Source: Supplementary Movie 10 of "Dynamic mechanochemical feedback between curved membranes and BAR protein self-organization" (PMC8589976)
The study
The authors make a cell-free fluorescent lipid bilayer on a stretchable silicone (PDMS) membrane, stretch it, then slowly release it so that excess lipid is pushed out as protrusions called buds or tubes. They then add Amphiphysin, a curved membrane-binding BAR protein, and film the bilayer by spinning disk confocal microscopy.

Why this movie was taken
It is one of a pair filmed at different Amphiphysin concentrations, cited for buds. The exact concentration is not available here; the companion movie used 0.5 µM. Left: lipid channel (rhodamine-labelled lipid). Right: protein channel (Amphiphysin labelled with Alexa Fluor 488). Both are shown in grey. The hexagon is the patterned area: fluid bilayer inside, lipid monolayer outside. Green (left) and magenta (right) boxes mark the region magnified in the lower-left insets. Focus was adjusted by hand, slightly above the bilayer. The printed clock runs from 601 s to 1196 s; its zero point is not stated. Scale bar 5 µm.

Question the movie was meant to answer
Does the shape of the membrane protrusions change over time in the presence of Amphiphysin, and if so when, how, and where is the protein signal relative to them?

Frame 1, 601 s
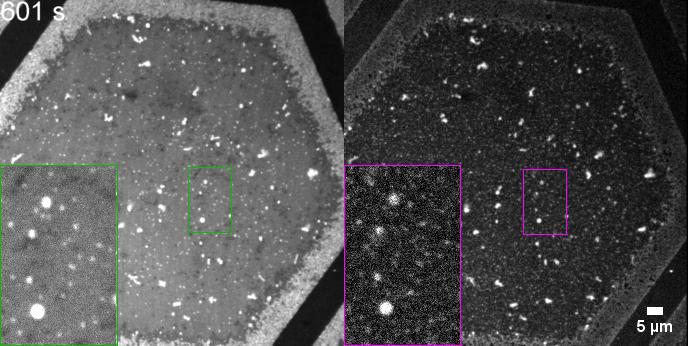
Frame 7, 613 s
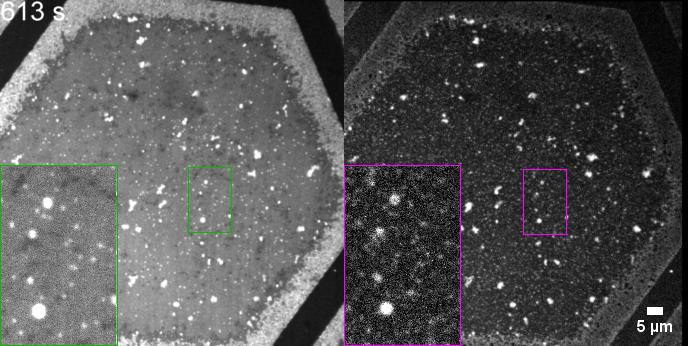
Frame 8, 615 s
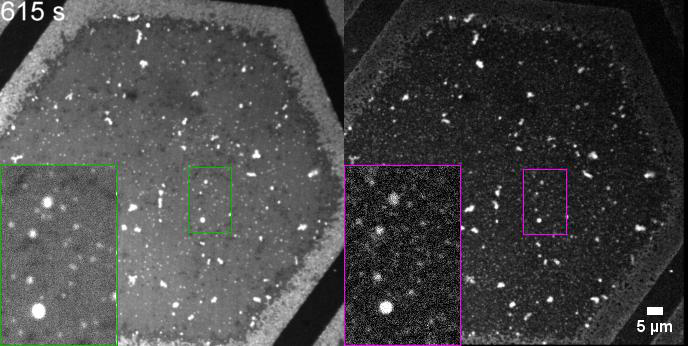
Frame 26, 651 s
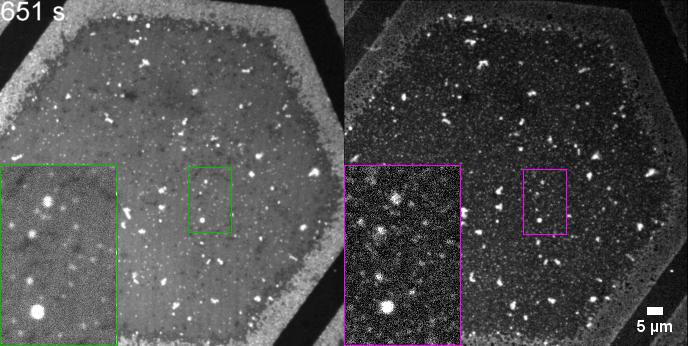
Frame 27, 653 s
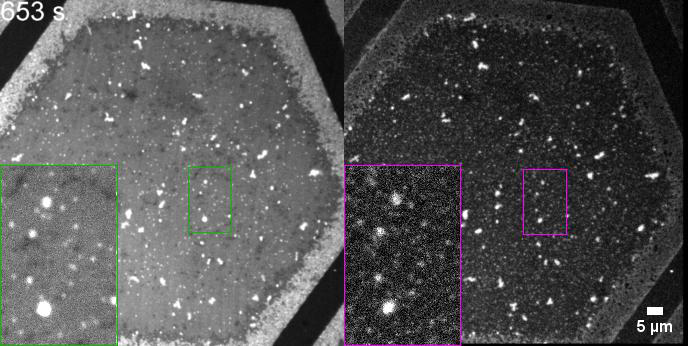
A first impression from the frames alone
Size-ordered, strongly delayed onset among neighbouring buds. Buds only micrometres apart share lipid composition and solution, yet the largest forms a stalk by 709 s, the uppermost elongates more than 300 s later, the next may be a short rod late, and the smallest stay round. All carry Amphiphysin early, so binding alone does not trigger remodelling. A threshold in bud area, membrane tension or absolute protein number is likely, with a stochastic nucleation time possible. Only a few buds support the order.

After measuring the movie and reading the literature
One big bud tubulates first; size otherwise weak
After a membrane-bending protein is added, one exceptionally large round bud grows a tube at least 225 seconds before the 11 other trackable buds in its field; those mostly start within a shared later window that is not clearly ordered by size, and other fields do not repeat a strict largest-first order.

What fails comes first. The idea that neighbouring buds start tubes in order of size does not hold firmly across the field. Among 12 buds that were round from the start, size ranks onset weakly (C=0.63-0.66, p=0.08-0.15), and without the one large inset bud hardly at all (C=0.55-0.59, n=11). The second-largest bud starts late. Two other protein movies do not repeat a strict largest-first order: in Movie 9 overall ranking is chance (C=0.51), and in Movie 15 it is modest (C=0.66, p=0.035) with five buds starting before the largest. The neutravidin control could not help: only three buds were trackable and two crossed the automatic threshold.

What stands is narrower. The large inset bud has a stub at 703 s and a stalk at 709 s, and leads 11 of 11 other trackable buds by 225-325 s, depending on threshold. The later order among its three neighbours is by eye only, because its tube sweeps over them.

A trap explains why the trend first looked strong. Movie 14 is the same field from 0 to 596 s, and shows that several large early objects in Movie 10 had been tubes that collapsed into clumps. Including them inflated concordance to 0.78.

Timing carries some information. Eight of the other 11 buds start at 960-1128 s and three do not start at the middle threshold. A constant-rate random process starting at 601 s fits poorly (P=0.005-0.029, 12 buds), but a late-rising random rate remains possible. The source paper offers a shared clock: protein diffuses slowly to the bilayer and reshaping begins near a coverage of 0.44. Before onset, protein per lipid ranks the 11 buds better than lipid does at one threshold (C=0.76, p=0.016), yet this is post hoc and fades in other settings; total protein does about as well. So coverage is a plausible but untested cause, and an absolute-protein threshold is not excluded. Detection also favours large buds.

The paper already reports that binding precedes remodelling, and simulates bud sizes, calling size dependence mild; its simulated buds start together. Figures 1 and 3 show single examples. I found no experimental onset-against-size plot, but the Supplementary Information PDF was unavailable. Unclipped stacks with calibrated coverage and area for many buds would settle it.

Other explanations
1. Size threshold or size order throughout (about 20%). For: large inset bud first of 12; Movie 15 (C=0.66, p=0.035); visual inset order. Against: n=11 C=0.55-0.59; Movie 9 C=0.51; strict order in 0 of 2 other fields; simulated 0.5, 1.0 and 1.5 um buds (Movie 17) all first move at frames 4-6 with the smallest not delayed, frame-to-time scale unread.
2. Delayed or time-rising random nucleation (about 15%). Constant rate is disfavoured, but a rate that rises late is not separable from the clock with 12 buds.
3. Detection limit (about 10% as main cause, likely contributory). For: less membrane gives shorter, dimmer tubes; 2 of the 3 never-starting buds are small (lipid 949, 991); gain falls late. Against: the third is large (1640), and buds of 763-1119 are detected at 1024-1060 s, before some of 1424-2110 at 1084-1128 s.
4. Tension, neck, pinning or enclosed volume (about 5%, untested): authors' reply cites pinning and uneven surface as sources of heterogeneity.
5. Drift: rejected, under 1 px. Manual focus could favour taller buds; not measurable.

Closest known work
Nearest, and the only paper opened: PMC8589976 (source). Same: delayed bud elongation, coverage threshold, shared diffusion clock, simulated size range. What is left: within-field onset times per bud, in which one large bud leads 11 others and the rest are not clearly size-ordered.
Titles and openings only, not opened: PMC4455092 (simulated tension alters N-BAR assembly dynamics), PMC4614383 (amphiphysin/BIN1 assembles cooperatively on tubes), PMC4750063 (simulated tubulation dynamics depend on protein density). Four searches returned no title about onset time against bud size; this is a limited search.

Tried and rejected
Fixed-noise-threshold length: failed on gain changes and neighbours. Naive 16-object size trend (C up to 0.78): rejected, includes collapsed tubes. Automatic onsets of the three small inset buds: contaminated. Exponential test from injection at 56 s (P=0.005): replaced by a start at 601 s because buds were selected as round then. Large bud's protein/lipid ratio: clipped. Spots of lipid below about 400: too dim. Neutravidin control: run, uninformative, 2 of 3 tracked buds crossed threshold. Movies 9 and 15: automatic scoring with one montage look; doublets and touching neighbours remain.

